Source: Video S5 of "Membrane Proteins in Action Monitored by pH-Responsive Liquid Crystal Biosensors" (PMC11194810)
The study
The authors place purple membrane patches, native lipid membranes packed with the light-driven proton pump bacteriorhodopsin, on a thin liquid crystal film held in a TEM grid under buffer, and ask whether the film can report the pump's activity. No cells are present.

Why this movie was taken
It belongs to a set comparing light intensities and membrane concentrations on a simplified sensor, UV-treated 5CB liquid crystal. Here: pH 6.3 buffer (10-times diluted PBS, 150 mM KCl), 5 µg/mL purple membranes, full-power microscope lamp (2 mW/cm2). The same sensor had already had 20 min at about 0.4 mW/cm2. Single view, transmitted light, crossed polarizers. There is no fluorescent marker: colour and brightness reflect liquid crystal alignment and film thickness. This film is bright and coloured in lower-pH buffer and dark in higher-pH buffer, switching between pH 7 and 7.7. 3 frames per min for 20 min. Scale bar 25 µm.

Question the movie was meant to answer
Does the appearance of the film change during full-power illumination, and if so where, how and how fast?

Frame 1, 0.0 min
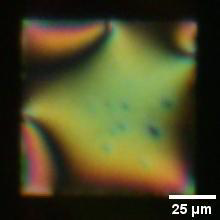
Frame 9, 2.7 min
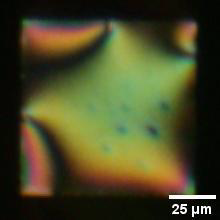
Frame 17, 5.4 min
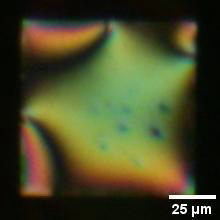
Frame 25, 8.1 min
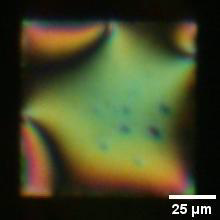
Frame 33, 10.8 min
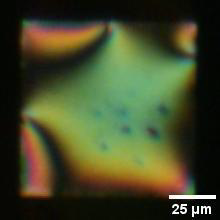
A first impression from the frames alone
Spot cores look dark because they cross an interference-colour minimum, not because the liquid crystal has switched upright. Frames: the cores go from the film's own colour through a dim blue-violet to red, and the merged core is clearly red rather than black from frame 48 on. The surrounding film moves more slowly along the same order. Established knowledge: in the retardance colour series, green falls through blue and violet to the red end of the order below, and the violet step has low luminance. Inference: the dark spots are graded dips in retardance that never reach extinction, so 'darkening' here is not a small version of the pH 7 to 7.7 switch. A core dipping further could look brighter again. Any brightness-based pH readout would then be non-monotonic and could misread membrane contact as alkalinization, or miss it. The notes follow the colour order but still treat spot darkness as a possible step toward switching.

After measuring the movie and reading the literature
Dark membrane spots later brighten through interference colours
In one liquid crystal film, all eight spots that looked darker than the film when this movie ended were brighter than it ten minutes into the next movie, in colours that suggest one continuing optical change rather than a reversal.

The decisive tests (narrow-band imaging, a compensator, stage rotation, a membrane-covered film kept dark) do not exist in these files, so mechanism is inferred.

Purple membrane patches settle on a liquid crystal film, and the paper reads local darkening or brightening as the pump changing pH beneath them. The first reader proposed that dark spots are only crossing a dim step in the interference colours.

Within this movie the observation is partly confirmed. The merged spot goes from green through dim blue to red from about frame 50; its luminance relative to the film falls from 0.93 to 0.72 and recovers to 0.83, while its red rises above the film's (103 against 72). The darkest spot ends grey with a trace of red. Of eight dark spots at the end, one is redder than its surroundings, one level, and six still at the green-blue stage.

The prediction that deeper spots look bright again is met in S6, the same hole with more membrane: all eight of eight end brighter than the film (1.32-1.72). Two were already bright after the unfilmed gap; six brightened on camera. By then 36% of random film positions are also locally bright, so it is the dark start at matched positions that matters, and 3 of 28 S6 tracks ended darker. In S1, another sensor, a few large spots show nested blue, violet, red and orange rings, as do Figs 3d and 6a; an automatic S1 count was uninformative.

A retardance dip explains this best. Absorption or scattering cannot make a spot brighter than the film. But for the darkest spot in mid and late S5 a plain loss of brightness fits as well, and a mixed model fits best everywhere.

One part of the interpretation fails. Falling retardance is what partial movement toward upright alignment produces, and the paper's pH series passes orange, pale yellow, whitish, then dark (Fig. S9). The spots may well be incomplete versions of the switch. Film thinning, or tilt imposed by the membrane, would look the same.

The consequence is limited to readout in this film: a spot can be dark, then bright, without reversing, so brightness alone does not give the pump orientation the paper assigns to it. The mean-intensity plot likewise depends on where the film sits in the colour series: two film regions in S4 brighten slightly by intensity while the whole-frame mean falls. The optics are textbook and the colours are in the paper's figures; what I did not find in print is the re-brightening of individual spots.

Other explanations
1. Partial switch toward upright: one physical cause of the dip, about 60%. For: same colour order as Fig. S9. Untested: no pH or tilt measurement. 
2. Film thinning, or tilted anchoring imposed by the membrane regardless of pH, about 30%. Gives the same colours; not excluded. 
3. In-plane rotation as sole cause, about 4%. Changes brightness, not hue; amplitude-only fits fail for the merged spot but do as well for the darkest spot in mid and late S5, so it may contribute there. 
4. Chromatic aberration as sole cause, about 3%. For: late spots have offset red and dark halves; blue grid edges sit 1 px from red and green. Against: red exceeds the surroundings over a 4-px aperture; S1 rings are roughly concentric. 
5. Pigment absorption or scattering as sole cause, about 2%. Cannot make a spot brighter than the film. 
6. Bright S6 spots are new patches pumping the other way, or tracking hops to bright neighbours. For: membranes were added in the unfilmed gap, and bright blobs are common by the end of S6. Against: the 8 spots reappear 1.0-6.0 px away, six of them still not bright (0.72-0.97) at S6 f1, and these brighten during S6 with endpoints within 3 px of their S6 start.

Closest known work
Nearest: PMC11194810 (the source, opened). Same movies and colours are shown; left as new is only that individual spots go from dark to bright, and what this does to reading brightness as pump direction. 
PMC8877457 (review, passages opened): gives optical retardation as thickness times birefringence, and sensors read as dark or bright; no spot re-brightening in the passages read. 
PMC9658472 (passages opened): simulated continuous planar-tilted-upright change in a nematic, said to agree with 5CB experiments; no optics, no membranes. 
PMC9026489 (passages opened): quantitative light leakage from a marginally tilted film at a solid interface. 
PMC4661494, PMC11359313 (abstracts only): Newton colours; multi-wavelength birefringence imaging, the measurement needed here. 
White-light interference brightness being non-monotonic is textbook optics. Searches in checks found no report of it for purple membrane spots.

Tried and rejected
Retardance maps without constraint: order ambiguous in corners and spot cores. 
Single-pixel core retardances: blurred cores mix colours and fits hit bounds. 
A definite core retardance for the darkest S5 spot: fits give 268-519 nm in mid and late S5, rejected. 
'Film retardance rate differs little between 0.4 and 2 mW/cm2': dropped as a claim. The ratio runs from about 0.9 to 3.4 across camera models and regions, one S4 fit jumps order, and lamp colour may change with power. The intensity slopes differ about five-fold. 
'Spots converge on one retardance from both sides' (S6, S7): different films and poor S7 fits. 
Automatic S1 count: 108 dark and 101 bright of 244 detections at f20, red-core count 82 to 80, on a film that is itself red or orange in places; detections mix film patches with spots, so it neither supports nor refutes the claim.

